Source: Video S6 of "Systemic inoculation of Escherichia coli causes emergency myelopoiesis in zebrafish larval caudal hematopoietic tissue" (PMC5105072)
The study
The authors inject DsRed-labelled, non-pathogenic E. coli into the bloodstream of zebrafish larvae at 2 days post-fertilization and study how blood cells and their progenitors in the caudal hematopoietic tissue (CHT, in the tail) respond, and what the transcription factor Pu.1 does in this.

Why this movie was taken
It is the wild-type counterpart of a movie of infected pu.1 mutants (Video S7). It appears to be a Tg(lyz:eGFP) larva, with neutrophils in green; the line is inferred from the matching mutant figure. Red is DsRed E. coli. Single panel, live confocal imaging (20x objective) of the anaesthetised larva's CHT over a grey transmitted-light view, one image every 5 min. The printed clock runs from 00:00 to 13:04, read as h:min; the matching mutant series covers 6 to 19 h after injection. Scale bar probably 20 µm, as in that figure. Authors' symbols: stars beside selected green cells, four-pointed stars beside red foci, arrowhead at free bacteria.

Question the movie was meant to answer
In a larva with normal Pu.1, how are the bacteria in the CHT distributed over time, and how do the green cells behave towards them?

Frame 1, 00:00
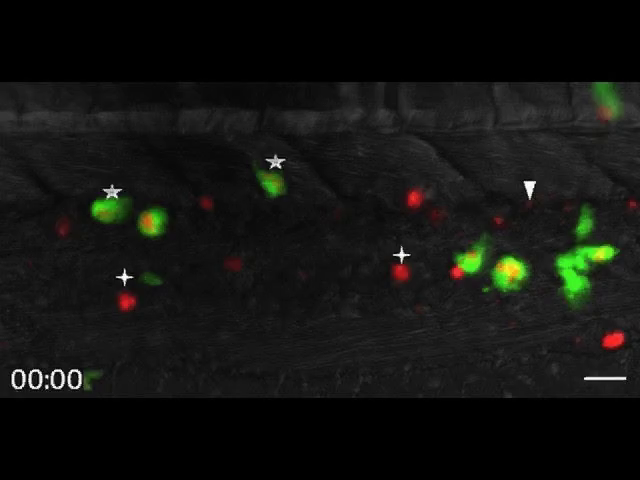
The caudal hematopoietic tissue is a plexus of venous vessels and stroma beneath the notochord, between the caudal artery and vein, where the larva's blood stem and progenitor cells settle and neutrophils and macrophages gather. Pu.1 drives progenitors toward these myeloid fates. In other zebrafish work, macrophages clear most blood-borne E. coli and venous endothelium also scavenges particles, whereas neutrophils engulf bacteria better on surfaces than in fluid. With normal Pu.1, this larva shows how a full myeloid compartment handles the load, as a baseline for the mutant.

Clearance from the blood is already well advanced, consistent with a start around 6 h after injection. Most DsRed is packed into compact clumps, with only faint specks such as those at the arrowhead left as free bacteria. Several lyz:eGFP neutrophils, including both starred cells, carry DsRed within their outlines, so they have probably phagocytosed bacteria, although overlap in depth could mimic this. Two loaded cells are rounded, while others are elongated or clustered, shapes typical of crawling cells. Other clumps, including those with four-pointed stars, lack eGFP; they probably sit in macrophages or endothelial cells, which carry no label here, so bacterial aggregates remain possible.

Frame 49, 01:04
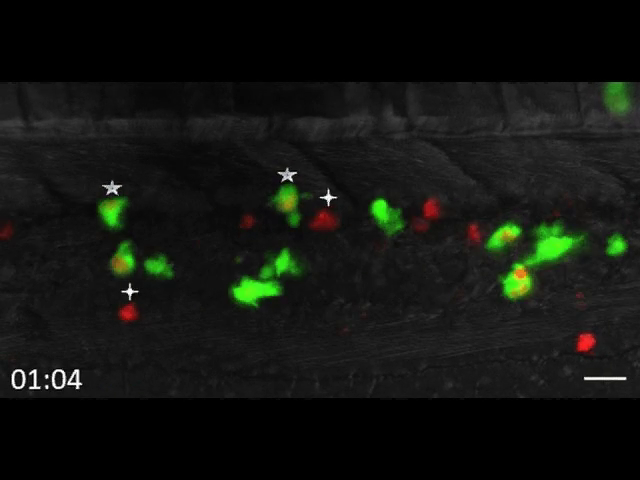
Most of the DsRed that can be followed is already held in compact bodies, and both loaded and unloaded neutrophils move among them. Both starred neutrophils keep DsRed inside their outlines through an hour of shape changes while moving little, which favours true uptake over overlap in depth. In the brightest loaded neutrophil the DsRed resolves into separate round bodies, probably phagosomes. The other loaded cell, beside the first starred one, stretches and crawls roughly 20 µm ventrally, and a DsRed-bearing neutrophil crawls along the ventral margin at 00:14–00:39, so a bacterial load does not stop motility. Neutrophils with little or no visible DsRed come and go between images, briefly gathering around loaded cells, perhaps drawn by chemoattractants.

The eGFP-negative foci behave differently from one another. One four-pointed-star focus shifts only slightly, while the other travels roughly 40 µm, first dorsally and then along the tissue, and broadens, so it probably rides in a motile macrophage rather than being a static aggregate. A neutrophil comes up against a nearby DsRed clump at 00:34–00:39, yet the clump persists, as expected if another cell already holds it. The faint bacteria marked until 00:19 are no longer marked; their capture is not visible.

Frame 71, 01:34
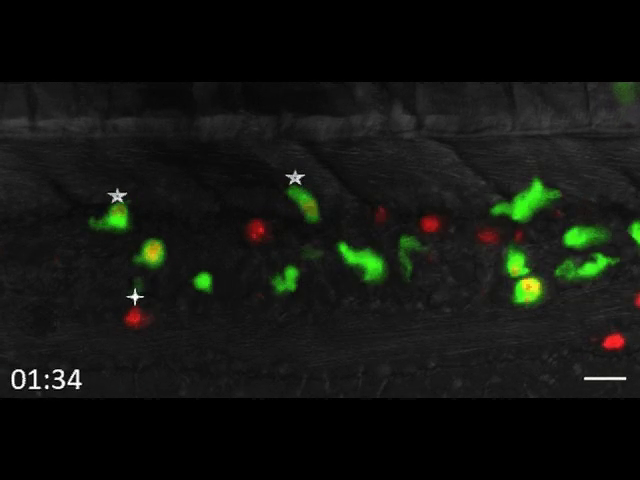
Most of the neutrophils' searching over this half hour does not lead to visible new uptake. One neutrophil reaches the bright ventral clump near the edge of the view at 01:09 and is gone by 01:14; another presses against a ventral focus at 01:19 and moves off by 01:24. Both clumps survive the contact, probably because other phagocytes already hold them, although the second has left its site by 01:29.

The starred neutrophils and the brightest, heavily loaded one retain DsRed and stay local. However, another DsRed-bearing neutrophil enters at the edge, elongates and leaves within about 10 min, so carrying bacteria again does not immobilise a neutrophil.

The formerly starred dorsal focus keeps going the same way along the tissue. It passes against a neutrophil at 01:09–01:14 and is roughly 35 µm farther on by 01:24, without acquiring lasting eGFP. This strengthens the case for a motile, unlabelled carrier, probably a macrophage, although 5-min sampling leaves its identity uncertain. The remaining four-pointed-star focus barely moves.

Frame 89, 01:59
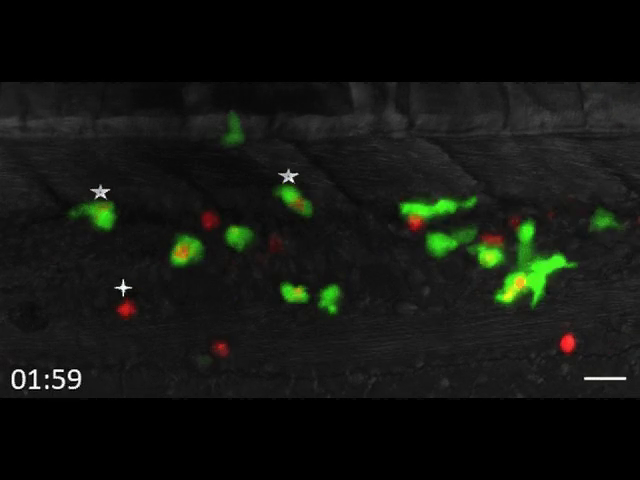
The neutrophils keep inspecting bacteria that other cells seem to hold, and direct contact still does not produce clear uptake. A dorsal focus stays nearly still until a neutrophil reaches it at 01:54. At 01:59 an elongated neutrophil lies along it, yet the DsRed remains mostly outside the eGFP outline.

Some eGFP-negative foci move on their own. The bright ventral one barely shifts until 01:49, then travels about 20 µm by 01:59, which favours a motile macrophage over a trapped aggregate. Another ventral focus appears at 01:39 and seems to jump over 40 µm in the last 5 min, too far to be sure it is the same carrier.

The starred neutrophils keep their bacteria and stay local. Of the two rounded, loaded neutrophils, one crawls about 15 µm and briefly touches a neighbour at 01:44; the other elongates and meets a branched neutrophil by 01:59, so phagocytosis has not stopped their motility. A smaller DsRed-bearing neutrophil appears ventrally at 01:59; whether it arrived loaded or just fed is unresolved.

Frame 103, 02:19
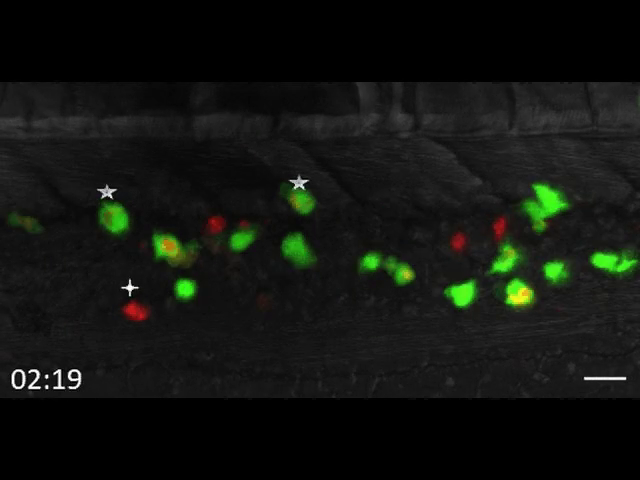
The neutrophils keep making brief contacts with bacteria they do not visibly take up. The dorsal focus lying along an elongated neutrophil at 01:59 is free of eGFP by 02:04. Neutrophils cover and touch it again at 02:09 and 02:14, yet at 02:19 it stands alone about 20 µm from its earlier site. Repeated survival of contact, with movement, fits bacteria inside a motile macrophage better than an exposed aggregate.

The bright ventral focus disappears between 02:04 and 02:09 with no neutrophil nearby beforehand, so it probably left the imaged volume. Another focus comes within about 20 µm of the four-pointed-star focus and is lost by 02:14, while the starred one broadens; a merger is possible but unproven.

Both starred neutrophils retain DsRed and stay local. A loaded neighbour stretches to roughly 30 µm, then is round again by 02:19, so its load still permits crawling. The paired loaded cells at 02:09 probably reflect movement during acquisition, not division or bacterial transfer.

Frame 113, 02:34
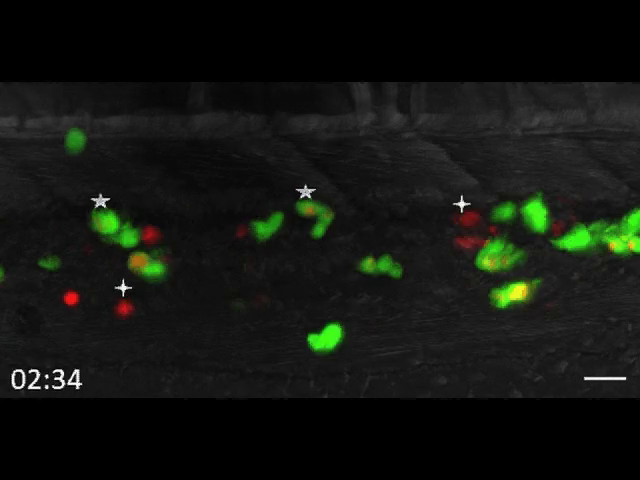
The eGFP-negative bacterial carriers move and regroup, while neutrophils keep contacting them without clear capture. The broadened ventral four-pointed-star focus resolves into two by 02:24. One stays put as the other moves away, leaving them about 25 µm apart by 02:34, so the possible merger was more likely two apposed carriers than lasting fusion. A single carrier dividing or losing cargo remains possible. In contrast, two foci farther along the tissue converge from about 20 to 10 µm, and one or both are now starred. A loaded neutrophil touches this pair at 02:29, yet both persist.

The dorsal focus travels about 30 µm in steps, passing neutrophils without acquiring eGFP, again as expected inside a motile macrophage.

The starred neutrophils retain DsRed and stay local while others join them. The brightest loaded neutrophil gathers its DsRed toward one pole at 02:24, then elongates, probably as phagosomes shift during crawling. One round neutrophil appears beside the notochord at 02:29, away from visible bacteria.

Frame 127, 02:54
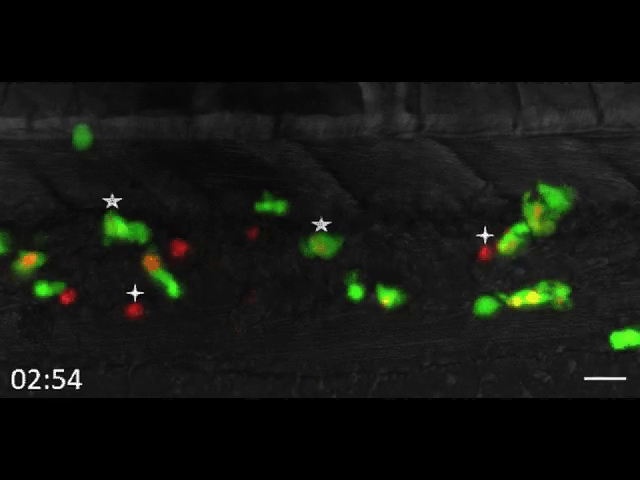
The neutrophils' contact with bacterial carriers may have led to capture in one place. The starred dorsal pair of eGFP-negative foci stays together until a neutrophil presses against one of them at 02:49; by 02:54 only its partner stands apart, beside a neutrophil with DsRed inside its outline and along its dorsal edge. Uptake is possible, but this neutrophil may have been loaded already, and the missing focus could be that body at its edge, hidden, merged or out of the volume.

Elsewhere contact still ends without transfer. A dorsal carrier lies against a loaded neutrophil at 02:44 and stands clear again at 02:49. Larval movement repeats many objects sideways at 02:44, so neither the several DsRed bodies of this carrier nor the doubled ventral starred focus there shows splitting or a visiting carrier; the ventral focus is single and in place before and after.

One starred neutrophil retracts from its elongated shape and crawls about 15 µm ventrally after 02:44, still carrying DsRed, so it is less stationary than earlier notes implied. The cluster of neutrophils at the edge disperses by 02:44, consistent with transient gathering.

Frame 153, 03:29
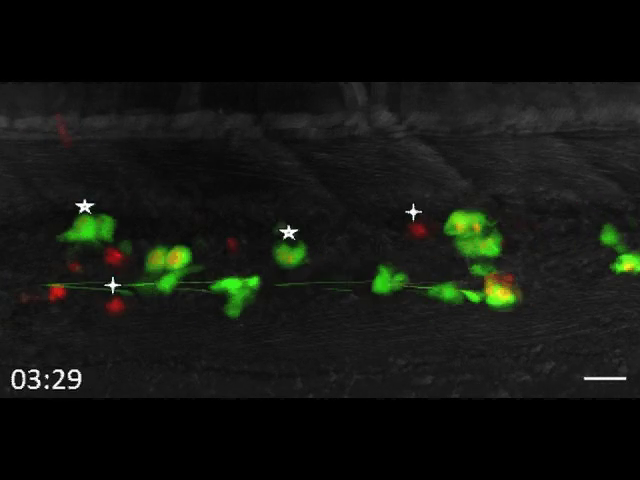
The possible capture reported at 02:54 now looks less likely. The neutrophil beside the starred dorsal focus carries DsRed at its margin, and by 03:14 a separate body stands at its edge. By 03:24 this body is alone and free of eGFP; at 03:29 DsRed lies against the brightest loaded neutrophil. The missing focus was therefore probably a carrier hidden behind the neutrophil, though release of bacteria cannot be excluded.

Elsewhere contact again spares the carriers. One dorsal focus touches the first starred neutrophil at 03:09 and is clear by 03:14. A neutrophil stretches to about 40 µm along the ventral starred focus at 03:09, and what is probably the same cell reaches a bright ventral focus at 03:14; neither focus gains eGFP. Allowing for tissue drift, the dorsal starred focus travels roughly 20 µm while both starred neutrophils stay local.

The notochord-side neutrophil elongates after 03:04 and leaves that site. The straight eGFP lines at 03:29 are probably a scan or flow streak, not protrusions.

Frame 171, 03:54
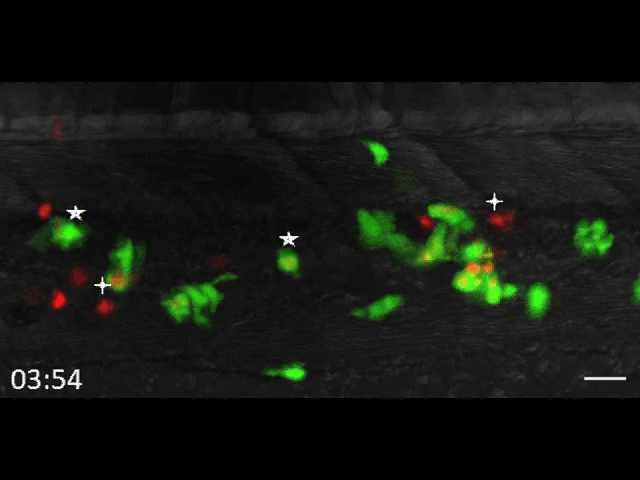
Neutrophils are gathering around bacteria-bearing cells, but close contact again leaves separate DsRed foci. Beside the dorsal focus, loaded neutrophils crowd into a row by 03:39 that seems to cover it; cells repeat sideways in that image, so movement exaggerates the row. By 03:44 one focus lies at the old site and another, now starred, about 35 µm away across the neutrophils. The mark has probably passed to a second carrier, though one carrier crossing beneath them is possible. At the brightest loaded neutrophil, DsRed stands outside its outline, then lies in several small bodies by 03:49; by 03:54 neutrophils crowd around these, although some repeated lobes there are again movement. They may be attracted by signals from infected phagocytes, but crowding makes it impossible to tell whose bacteria are whose.

The second starred neutrophil extends to one side of its DsRed at 03:44, to the other at 03:49, then rounds up, as if reversing polarity around a nearly stationary phagosome. The ventral starred focus persists despite a loaded neutrophil stretching beside it. Other neutrophils, with no visible load, patrol near the notochord and at the ventral margin.

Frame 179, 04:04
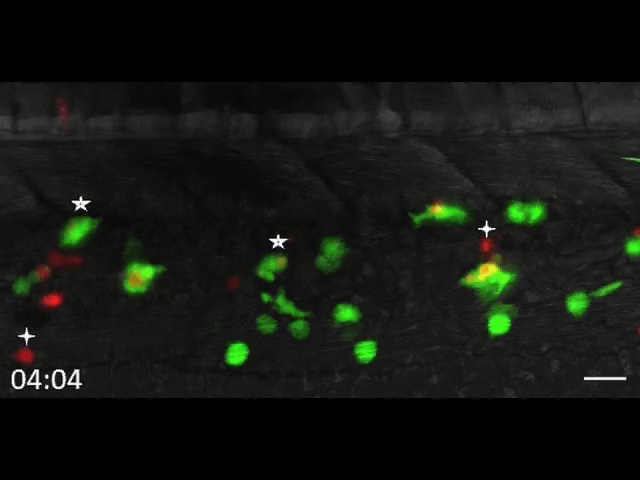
The neutrophil gathering around the infected cells breaks up within one 5-min interval, so it looks like a transient swarm rather than a lasting cluster. By 03:59 the crowded neutrophils have separated, and by 04:04 one loaded neutrophil still touches the dorsal starred focus, which remains free of eGFP. A second dorsal focus beside them is lost at 03:59, just as the adjacent neutrophil shows central DsRed. This is a candidate uptake, but that cell already had some signal and may only be hiding the focus.

The ventral starred focus, nearly static until now, travels roughly 40 µm, mostly along the tissue and partly ventrally, while its bright neighbour barely moves. If the mark follows one object, a motile macrophage is the likelier carrier.

The second starred neutrophil shuttles back and forth by roughly 10 µm, keeping its DsRed. The first shows no clear load at 04:04, so its earlier signal may have been partly overlap.

Ventrally, branched neutrophils give way to round, mostly unloaded ones, perhaps loosely attached in the vein, though turnover between images is possible.

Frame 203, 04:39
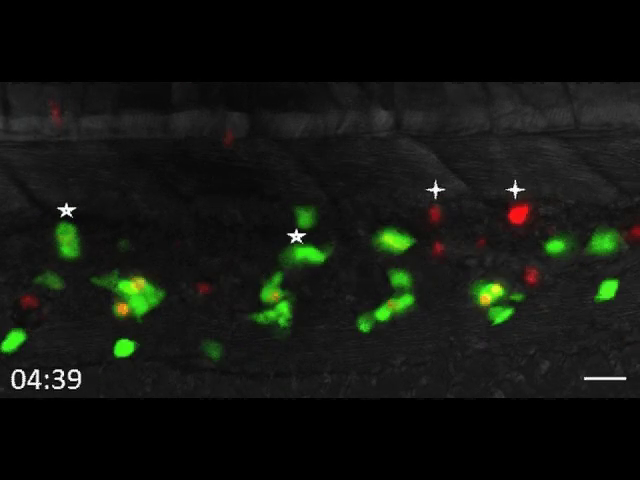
Neutrophils again surround bacterial carriers without clearing them. A DsRed body beside the brightest loaded neutrophil lies at its ventral edge until 04:14, is lost at 04:19, reappears dorsally and stands clear by 04:34, as if a carrier had slipped past. The neutrophil keeps its own load, now two round bodies, probably phagosomes. The dorsal foci spread and shift without gaining eGFP. A dim focus among the central neutrophils barely moves and survives contact, so a sessile cell, perhaps endothelial, could hold it.

A much brighter focus appears dorsally at 04:39. It may be the carrier last seen ventrally at 04:24, or one entering from another depth; new bacterial growth would be too fast.

Round ventral neutrophils nearly vanish by 04:19, number about six at 04:34, then dwindle, supporting turnover along the vein. Loaded neutrophils gather around the rounded one. The second star now marks a neutrophil without visible DsRed, while a loaded one lies ventral to it, so the mark may have changed cells.

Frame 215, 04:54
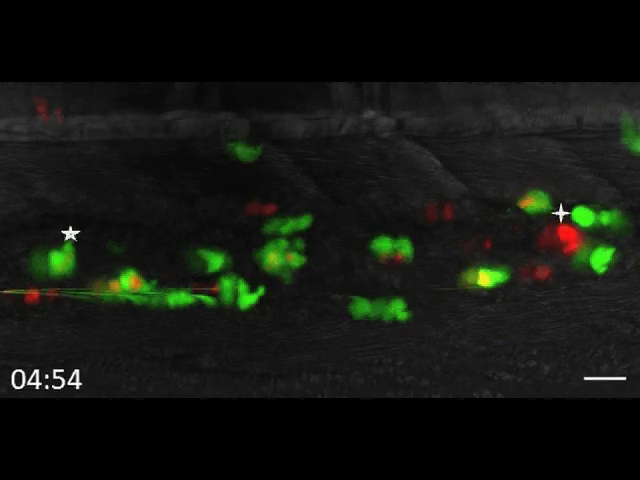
Two eGFP-negative carriers crawl steadily across several images, the strongest sign yet that motile cells, probably macrophages, hold these bacteria. One travels about 35 µm ventrally from beside the notochord into the CHT, at roughly 2.5 µm/min. The brightest starred focus shifts about 25 µm past neutrophils without gaining eGFP. Its broadening is less certain: a dimmer halo appears at 04:49, but larval movement doubles many objects at 04:54, so neither fusion nor division can be read there.

The neutrophils again make contact without lasting capture. DsRed sits at one pole of a neutrophil near the edge at 04:44 and 04:49, yet the neutrophils there at 04:54 show no load, so apposition or brief uptake is likelier than stable phagocytosis. The brightest loaded neutrophil elongates and turns while keeping its bacteria, and the gathering around the rounded, heavily loaded one has loosened by 04:44. Ventrally, four unloaded neutrophils line up at 04:49, after none at 04:44, and have mostly gone by 04:54, further supporting rapid turnover along the vein.

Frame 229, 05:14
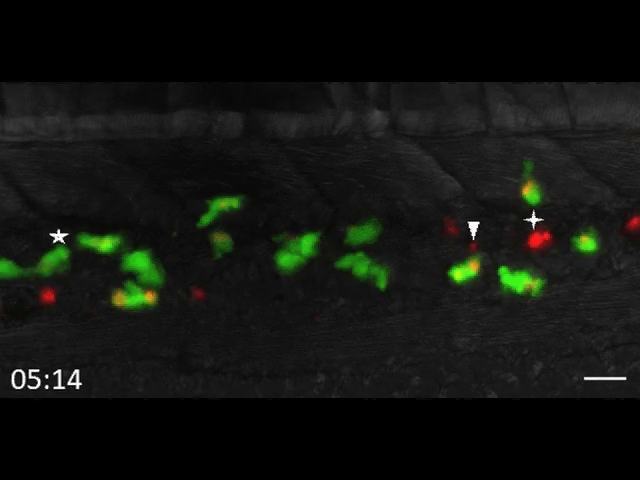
The neutrophils now come closest to actually capturing bacteria from another site. At 05:09 a bright neutrophil stretches between the starred focus and a dimmer one just ventral to it, touching both. By 05:14 the starred focus stands clear and eGFP-negative, but the dimmer one is gone, and a neutrophil in that place has DsRed inside its outline. Uptake is plausible, since the two neutrophils nearby at 05:04 showed no load, but a different, already loaded cell could have arrived. Near the edge no loss is shown: the paired foci at 05:04 are probably one focus repeated by larval movement, since a single focus lies there before and after, with a DsRed-bearing neutrophil arriving beside it at 05:09.

Faint specks are marked as free bacteria again from 05:04. One was already visible at nearly the same place at 04:59, so the mark does not show new release; it remains at 05:14, with the brightest loaded neutrophil just ventral to it, so clearance is not complete.

Elsewhere, neutrophils pack around rounded, loaded ones at 04:59 and scatter by 05:09, another brief swarm. At 05:14 DsRed lies at both ends of one loaded neutrophil, or in two apposed cells.

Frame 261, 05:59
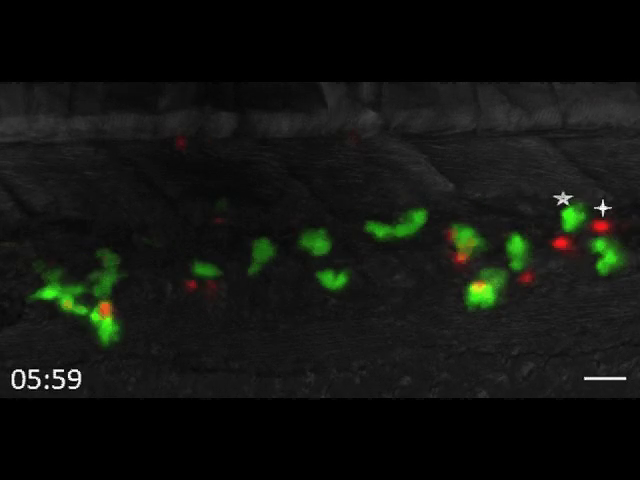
Neutrophils converge on bacterial carriers and scatter again, and once more the carriers survive. The brightest starred focus moves about 30 µm by 05:29 and presses against loaded neutrophils until 05:39, yet stands eGFP-negative at 05:44. Around it, elongated neutrophils crowd together until 05:49 and disperse by 05:59, leaving two bright foci about 20 µm apart. Either a second carrier arrived or the first divided or split its cargo.

The possible uptake at 05:14 now looks doubtful: by 05:24 DsRed lies outside the ventral edge of a neutrophil there, it stands alone by 05:34 and then barely moves, so the focus was probably only hidden. A sessile macrophage or endothelial cell could hold it, and likewise the faint foci persisting farther along the CHT.

The free bacteria stay marked to 05:29, when neutrophils crowd beneath them, and are unmarked by 05:34, their capture unseen; the nearby loaded neutrophil keeps its DsRed. By 05:59 branched neutrophils surround another loaded cell, suggesting fresh recruitment.

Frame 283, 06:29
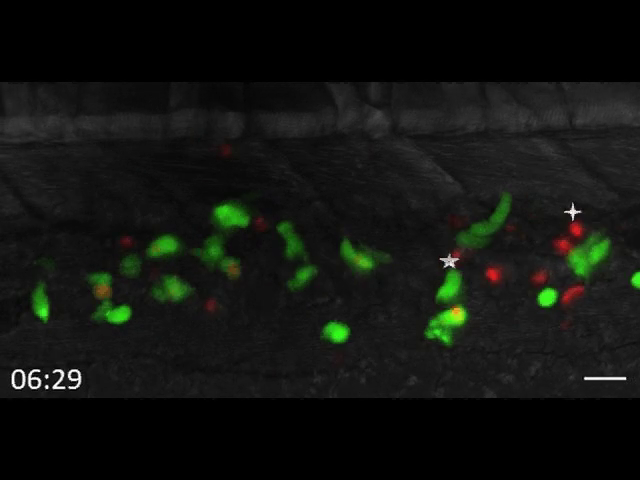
The neutrophils still do not visibly reduce the eGFP-negative bacterial load, and one of them seems to carry bacteria out of the tissue. A starred neutrophil filled with DsRed appears dorsal to the foci at 06:14; probably the same cell is at the edge of the view by 06:19, then gone, so a load does not hold a neutrophil in the CHT.

The two bright carriers come within about 8 µm, separate to 20 µm and close again, so they have not fused, and they remain eGFP-negative. A neutrophil tip touches a more ventral focus at 06:19, yet this stands free by 06:24.

DsRed apparently inside the dorsal starred neutrophil at 06:04 is left standing alone at 06:09, so its load was probably overlap. The brightest loaded neutrophil shows two DsRed bodies until 06:19, then one, with a new free focus about 15 µm away: an emerging hidden carrier is likelier than release, but release is not excluded. The branched neutrophils around the other loaded cell disperse by 06:19.

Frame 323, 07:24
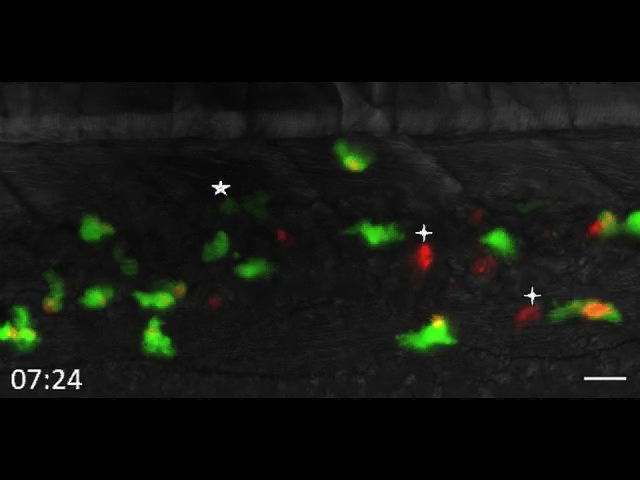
The neutrophils build another short swarm around a bacterial carrier, which survives it. A bright, multi-bodied DsRed focus lacking eGFP is in place by 06:39. By 06:54 several neutrophils, some already loaded, crowd against it, and some DsRed overlaps one of them; at 07:04 the focus is still pressed to that neutrophil. By 07:09 the neutrophils have drawn back and a bright focus stands alone, so contact did not empty the carrier, though partial transfer is possible. The brightest loaded neutrophil crawls about 25 µm, partly ventrally, by 06:39, then stays local, branching around its retained DsRed.

Free bacteria are marked once more at 07:09, with hardly any DsRed visible there, and not afterwards.

At 07:24 a neutrophil with a large internal DsRed body lies where a free focus stood at 07:14. It may have engulfed it, or arrived loaded. Another loaded neutrophil reaches tissue beside the notochord, so phagocytes again carry bacteria beyond the CHT.

The newly starred dorsal neutrophil is bright until 07:04, but only dim eGFP remains beside the mark afterwards. It probably crawled off, exposing deeper or weakly expressing cells; death is not shown.

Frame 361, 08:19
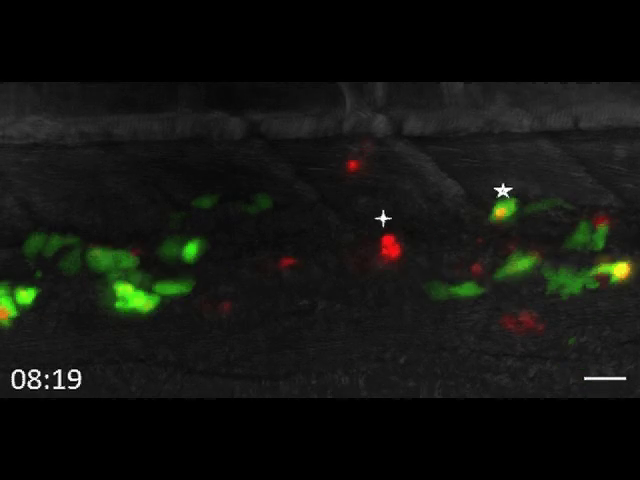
Bacterial carriers that lack eGFP meet and part here without passing their load to neutrophils. The starred focus, one compact mass until 07:49, shows two main bodies at 07:54. These lie about 12 µm apart at 07:59, one close to a round neutrophil, touch at 08:04 and stand about 15 µm apart under separate marks at 08:14, then form one compact, eGFP-negative cluster at 08:19. Repeated joining fits two apposed macrophages better than fusion, though one carrier splitting its cargo is possible. The sideways doubling at 08:09 affects many objects, so the broad cluster and paired loaded neutrophils there probably reflect larval movement.

Elsewhere neutrophils crowd over dimmer foci at 07:39 and disperse by 07:44, leaving DsRed beside them, another brief swarm.

Oval, mostly unloaded neutrophils line the ventral tissue at 07:34, are few by 07:44, return by 07:59–08:04 and are absent at 08:09, suggesting repeated turnover along the vein. A bright neutrophil visits the earlier starred dorsal site from 07:39 to 07:59, then leaves the persistent dim eGFP cells, supporting departure rather than death.

A DsRed focus near the notochord at 08:19 may be a carrier outside the CHT; its origin is unseen.

